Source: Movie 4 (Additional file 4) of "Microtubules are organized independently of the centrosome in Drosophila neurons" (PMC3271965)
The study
The authors ask whether the centrosome, built around the centrioles, has a role in organizing microtubules in Drosophila neurons. They follow growing microtubule ends in living embryos and larvae, examine centriole position and centrosomal proteins, and disturb centrioles by mutation or laser.

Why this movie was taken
It shows dividing cells, for comparison with neurons. A larval brain was dissected and filmed live as an explant in PBS on a gas-permeable membrane, with a Zeiss LSM 510 confocal microscope. EB1-GFP, driven by elav-Gal4, binds the growing plus ends of microtubules, which can appear as moving comets. The cross also carried the centriole marker RFP-Fzr, but the frames are greyscale and appear to show only EB1-GFP. No mutation or injury is described. Single panel; no label says which cells are neuroblasts. The printed clock runs from 0.00 to 47.04 s; scale bar 10 µm.

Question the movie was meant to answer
In larval neuroblasts, where in the cell do growing microtubule ends appear, and along what paths do they move?

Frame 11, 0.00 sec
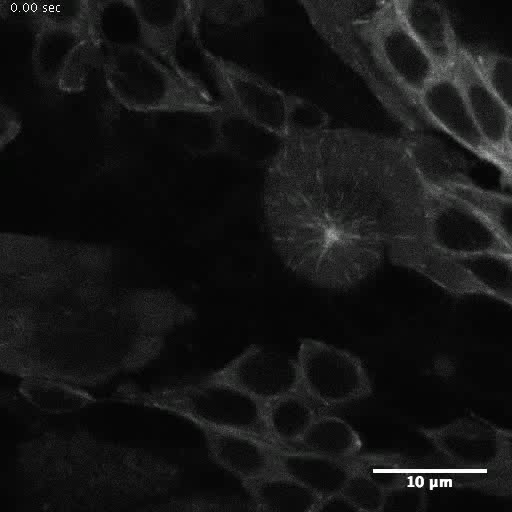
This larval brain explant holds large stem cells, the neuroblasts, among their smaller progeny. Neuroblasts divide repeatedly and asymmetrically, each time renewing themselves and budding off a smaller cell whose division yields neurons or glia. EB1 recognises the cap at growing microtubule plus ends, so EB1-GFP reports growth, not the whole microtubule array. In cycling cells, a centrosome carrying γ-tubulin-rich material nucleates microtubules, holding their minus ends while the plus ends grow outward. The movie tests whether growth starts from such a point here, as a reference for neurons.

One cell, about 14 µm across, must be the neuroblast that the movie's opening title announces, since it is the only large cell with an aster. It has an active organizing centre: EB1-GFP concentrates at one off-centre focus, with streaks radiating toward the cortex. That is most likely a centrosome, although the centriole marker is not visible here. Only one aster lies in this plane. In other studies, interphase neuroblasts keep one active centrosome while its sibling stays inactive until mitotic entry [PMC7433902], but a mitotic cell with its second pole out of focus would look similar, so the cycle stage is open. The smaller cells, probably neurons or other progeny, carry EB1-GFP in thin cytoplasm around dark nuclei, with no comparable aster. The direction of growth cannot be read from a single frame.

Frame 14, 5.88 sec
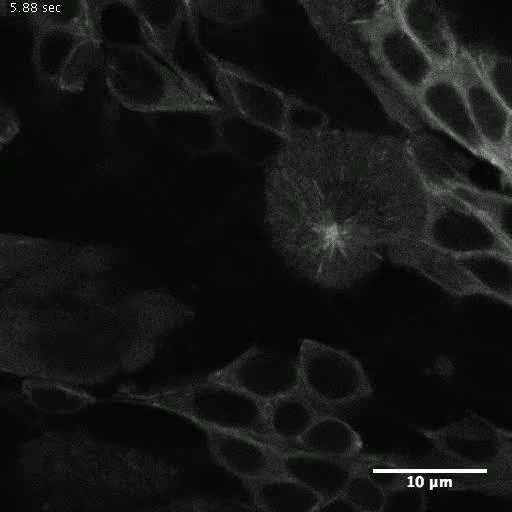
The aster keeps sending out newly growing microtubule ends from the same place, which makes it a sustained nucleation site and not a chance crossing of filaments. The focus barely shifts over about 6 s, while the EB1-GFP streaks around it are replaced between frames. One streak on the side toward the nearest cortex leaves the focus and lies roughly 1.5, 2 and then 3 µm away, an outward speed near 0.4–0.5 µm/s if it is the same comet. Such fast turnover fits EB1 binding only the fresh cap and falling off the older lattice behind it, as known from other work.

Other streaks point radially outward, some almost reaching the cortex. Those on the cell's larger side seem to skirt a dimmer zone beside the focus, perhaps the nucleus, which would favour interphase but does not establish it. The smaller cells show no comparable aster; their diffuse or crowded signal does not let me follow individual ends.

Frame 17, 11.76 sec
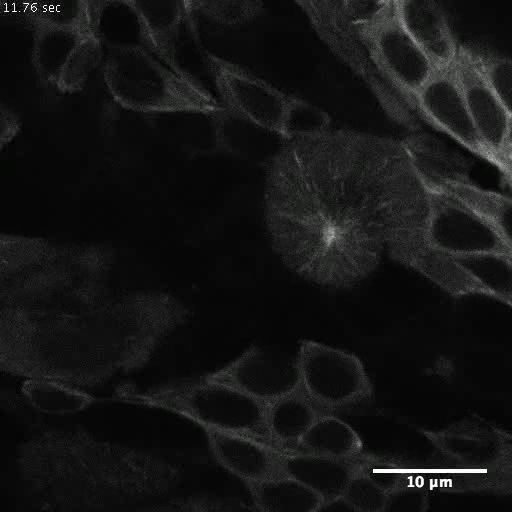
The neuroblast's growing microtubule ends now reach from the organizing centre almost to the cortex, so the aster can explore most of the cell. The focus stays put, and newly growing ends keep appearing around it in every direction. On the side away from the neighbouring progeny, one EB1-GFP streak lies about 6.5 to 7 µm from the focus, still points along a radius, and shifts outward by about 0.7 µm in the last 2 s. If it is one comet, that is roughly 0.35 µm/s, close to the earlier estimate, so growth probably continues steadily far from the centre.

My reading of the dim zone as a nucleus is weaker than I suggested: it lacks the sharp dark outline of the progeny's nuclei, so a nucleus above or below this plane, or mitotic breakdown of the nuclear envelope, remains possible. The bright streak at the boundary with a neighbour hardly moves, so I would not count it as a growing end.

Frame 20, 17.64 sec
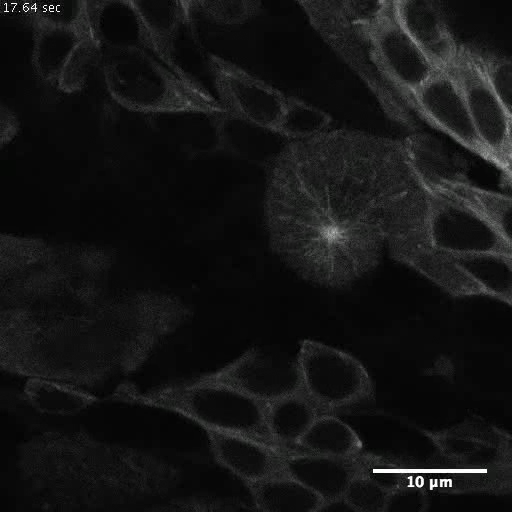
The neuroblast's centrosome, if that is what the focus is, keeps supplying new growing ends while older ones finish their run at the cortex. The comet I followed on the side away from the progeny reaches the cell edge: its front is about 8.6 µm from the focus by 13.72 s and stays there at 15.68 s while the streak behind it shortens, and only a faint trace remains at 17.64 s. EB1 leaves when the growing cap is lost, so that microtubule probably stalled at the edge and then paused or began shrinking, although its tip may have left the focal plane.

Meanwhile another end runs straight toward the progeny-side boundary. It lies about 5.3 µm out at 11.76 s and 7 µm at 17.64 s, and on the same bearing a bright end was already at about 4.5 µm at 7.84 s. If this is one comet, it grows for about 10 s at close to 0.25 µm/s without turning. A shorter streak extends from the aster into the cell's larger side, from about 2.5 to 4 µm. These outward paths suggest that plus ends face the cortex and minus ends the centre. The larger side still shows no sharply outlined nucleus and no second aster, so the cycle stage remains open.

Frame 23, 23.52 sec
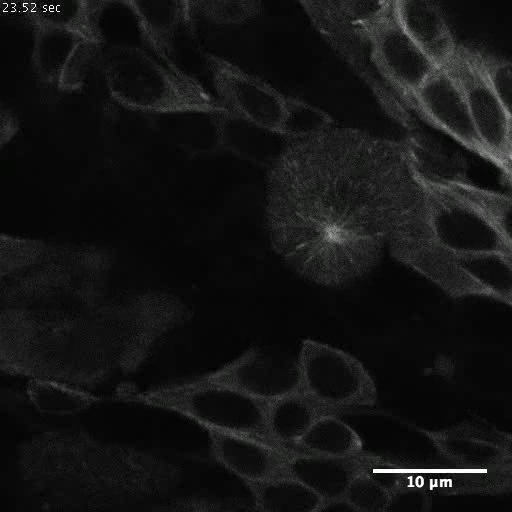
The neuroblast keeps renewing its aster: the centrosome stays in place while one set of growing ends runs out and another replaces it. The EB1-GFP comet heading for the progeny-side boundary moves on only from about 7.0 to 7.4 µm in 2 s, roughly 0.2 µm/s and close to its earlier pace, and is no longer distinct from the boundary by 21.56 s. Behind it, two more ends advance on bearings a little to either side, from about 5 µm at 19.60 s to roughly 6.1 and 6.6 µm at 23.52 s, near 0.3 and 0.4 µm/s, so ends are probably launched one after another into the same sector.

By 23.52 s, fresh streaks point toward the nearest cortex, the clearest about 3 µm out, while the long streaks seen earlier on the larger side have given way to many short, mostly radial ones. This shift in which sector looks brightest is probably chance nucleation plus microtubules entering and leaving the focal plane, not a reorientation of the aster. Growing ends now appear across much of the larger side, which further weakens my suggestion of a nucleus in this plane.

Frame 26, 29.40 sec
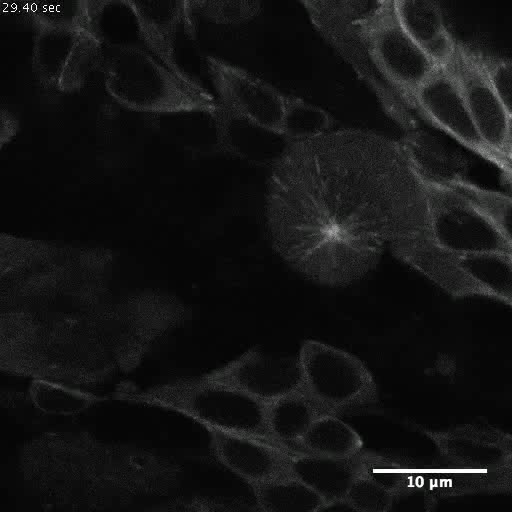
The neuroblast's centrosome keeps launching growing ends, and these hold straight radial courses away from it. Toward the cortex opposite the progeny, one EB1-GFP comet moves from about 5 to 6 µm from the focus during the last 2 s without changing its bearing. Another, toward the junction with the progeny, goes from roughly 2.7 to 3.7 µm. If each is a single comet, both grow near 0.5 µm/s, so growth in opposite sectors looks similar, faster than some earlier comets but within the error of such short tracks.

The larger side carries many short ends at 25.48 and 27.44 s, and the dim zone beside the focus nearly fills with EB1-GFP at that time. At 29.40 s the progeny-facing part looks smooth, but the recording's image quality changes across the whole field in that frame, so I cannot read this as a loss of growing ends. Clear radial streaks remain on the other sides of the aster, as expected if nucleation goes on. The signal in the smooth part is not excluded as it is from progeny nuclei, so it does not revive the nucleus idea. No second aster appears, so the cycle stage stays unresolved.

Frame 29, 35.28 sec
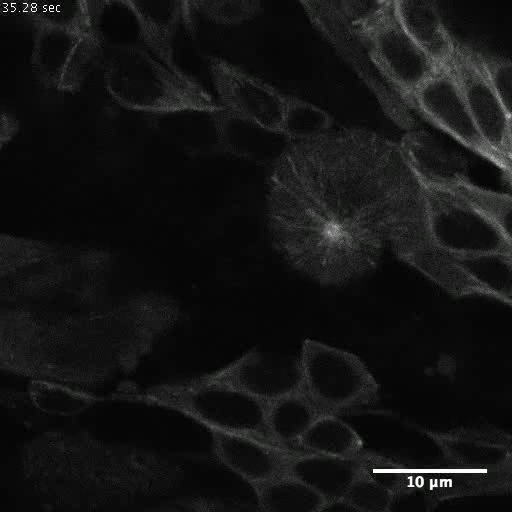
The neuroblast's aster keeps growing outward on all visible sides. Short radial EB1-GFP streaks are again visible toward the progeny-facing side by 33.32 s, and since the smoothness there at 29.40 s was unreliable, the simplest reading is that growth in this sector never stopped. The focus stays put.

Toward the cortex opposite the progeny, the front of one streak advances from about 7 to 7.7 µm by 31.36 s, roughly 0.35 µm/s, and then shows no clear further advance by 33.32 s. The streak along this path now stretches from about 3.5 to 7.7 µm, too long for the single comets seen elsewhere here, so several ends probably follow the same track. Farther round, on the side away from the progeny, another end goes from about 6.3 to 7.3 µm in the last 2 s, near 0.5 µm/s if it is one comet, and approaches the cell edge.

By 35.28 s, short EB1-GFP streaks also lie close to the far cortex, about 8 µm out, so growing ends still reach the cell edge. The zone between focus and far cortex remains dimmer, with the clearest rays on either side. This slightly revives the possibility of a nucleus near this plane, but without a sharp boundary or second aster, the cycle stage remains unresolved.

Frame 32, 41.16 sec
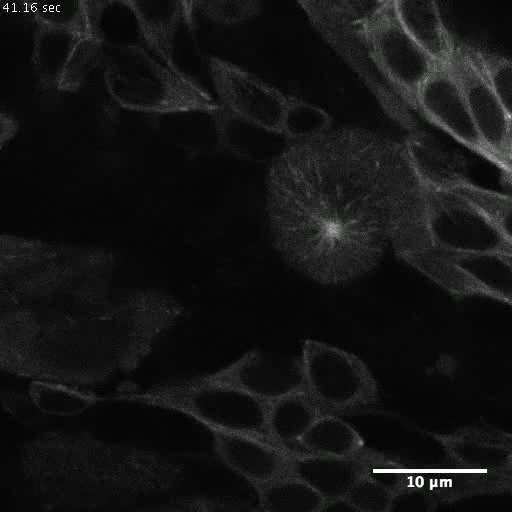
The neuroblast's centrosome now sends growing ends into the sector that looked dim at 35.28 s, again without shifting its own position. By 41.16 s, short EB1-GFP streaks point from the focus toward the far cortex. One goes from about 2.8 to 3.4 µm out in the last 2 s, near 0.3 µm/s if it is the same comet. Farther along this side, an isolated streak lies about 7 µm from the centre, but I cannot trace it back to the focus, so its origin is unknown.

These ends weaken the nucleus idea I had slightly revived: microtubules are growing into part of the dim zone, although they could pass over or under a nucleus. Around the focus, a tight crown of short rays extends in nearly every direction, including toward the nearest cortex, fitting continued nucleation there. The progeny still show no comparable aster, and with no second pole in view the cycle stage remains open.

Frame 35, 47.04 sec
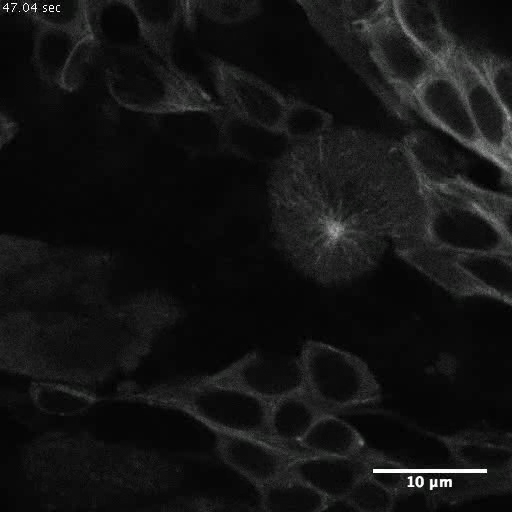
The neuroblast's growing ends complete their runs from the centrosome to the cell edge. On the far side, beside a small neighbouring cell, the front of one EB1-GFP comet goes from about 6 to 8 µm from the focus by 45.08 s, near 0.5 µm/s if it is a single end. By 47.04 s the front has barely moved while the tail has shortened. EB1 is probably still falling off the older lattice while growth stalls against the cortex, although tilting out of focus could look similar.

The isolated streak whose origin I could not tell advances unevenly from about 7 to nearly 9 µm on a nearly constant radial bearing, so it probably came from this aster. It then appears hooked near the progeny junction, perhaps bending at the cortex.

Over 47 s the focus stays put as the main visible source, with mostly outward radial growth. The progeny show no such aster, and the neuroblast's cycle stage remains unresolved.

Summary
One large cell, the neuroblast announced in the movie's title, keeps a single off-centre organizing centre, most likely its centrosome, which launches growing microtubule ends outward throughout the 47 s. EB1-GFP marks only the growing caps, so the streaks show where microtubules extend, not the whole array. At 0.00 s the aster is already established. Comets then move away along mostly straight radii at roughly 0.2–0.5 µm/s, and several reach the cell edge. The longest run, toward the progeny, goes from about 4.5 to 7.4 µm between 7.84 and 19.60 s, near 0.25 µm/s if it is one end.

One comet stops at the cell edge at about 14–16 s, shortens and fades by 17.64 s; another merges with the progeny-side boundary near 22 s. Many short ends fill the larger side around 23–27 s. The smooth look of the progeny-facing part at 29.40 s coincides with a change in image quality over the whole field, so it is not evidence that growth stopped. At 45–47 s one comet apparently stalls at the far cortex and another hooks near the progeny. The focus shifts by less than 0.5 µm, about as much as the cell edge. The smaller cells carry EB1-GFP around dark nuclei without a comparable aster. The neuroblast's cycle stage remains unresolved.

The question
In this neuroblast, growing ends appear mainly at one central focus and move radially toward the cortex, which suggests minus ends at the centre and plus ends outward. The persistent aster is visible at 0.00, 11.76, 23.52, 35.28 and 47.04 s; outward movement depends on intermediate frames, especially 11–21, 24–28 and 31–35. On the three sides measured, the whole pattern shifts outward at about 0.25–0.35 µm/s, with no matching inward flow.

The movie answers the question clearly for this cell and plane, but only partly for neuroblasts generally. Only one cell shows a clear aster, and the centriole marker is not visible. A few ends could arise elsewhere, because frames 2 s apart do not let every comet be traced to its origin. Neurons need separate evidence.

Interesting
1. The focus lies about 4.5 µm from the nearest cortex, on the side away from the progeny at the junction, and about 9 µm from the far cortex. In other studies, the active interphase centrosome is tethered to the apical cortex and predetermines spindle alignment [PMC7433902]. The offset is clear; that meaning is a guess. Imaging Bazooka or aPKC, a centriole marker and a nuclear marker through the next division would test it.

2. A dimmer zone a few µm wide stays beside the focus, toward the far cortex, nearly filling at 25–27 s and dimmest near 39 s. It never falls below about 70% of the signal farther out, whereas progeny nuclei fall to roughly a third of their cytoplasm. A nucleus just above or below the plane, or uneven nucleation, could explain it. I am sure it persists but not of its cause. Fast volumetric EB1 imaging with nuclear and γ-tubulin markers would separate these.

3. Two comets shorten at the cortex (14–16 s and 45–47 s) and one hooks near the progeny junction (47 s). Cortical proteins might capture or bend plus ends, or growth may simply meet a physical barrier. With three examples, confidence is low. Faster imaging with a membrane marker, before and after reducing cortical dynein or its anchor Mud, would test capture.

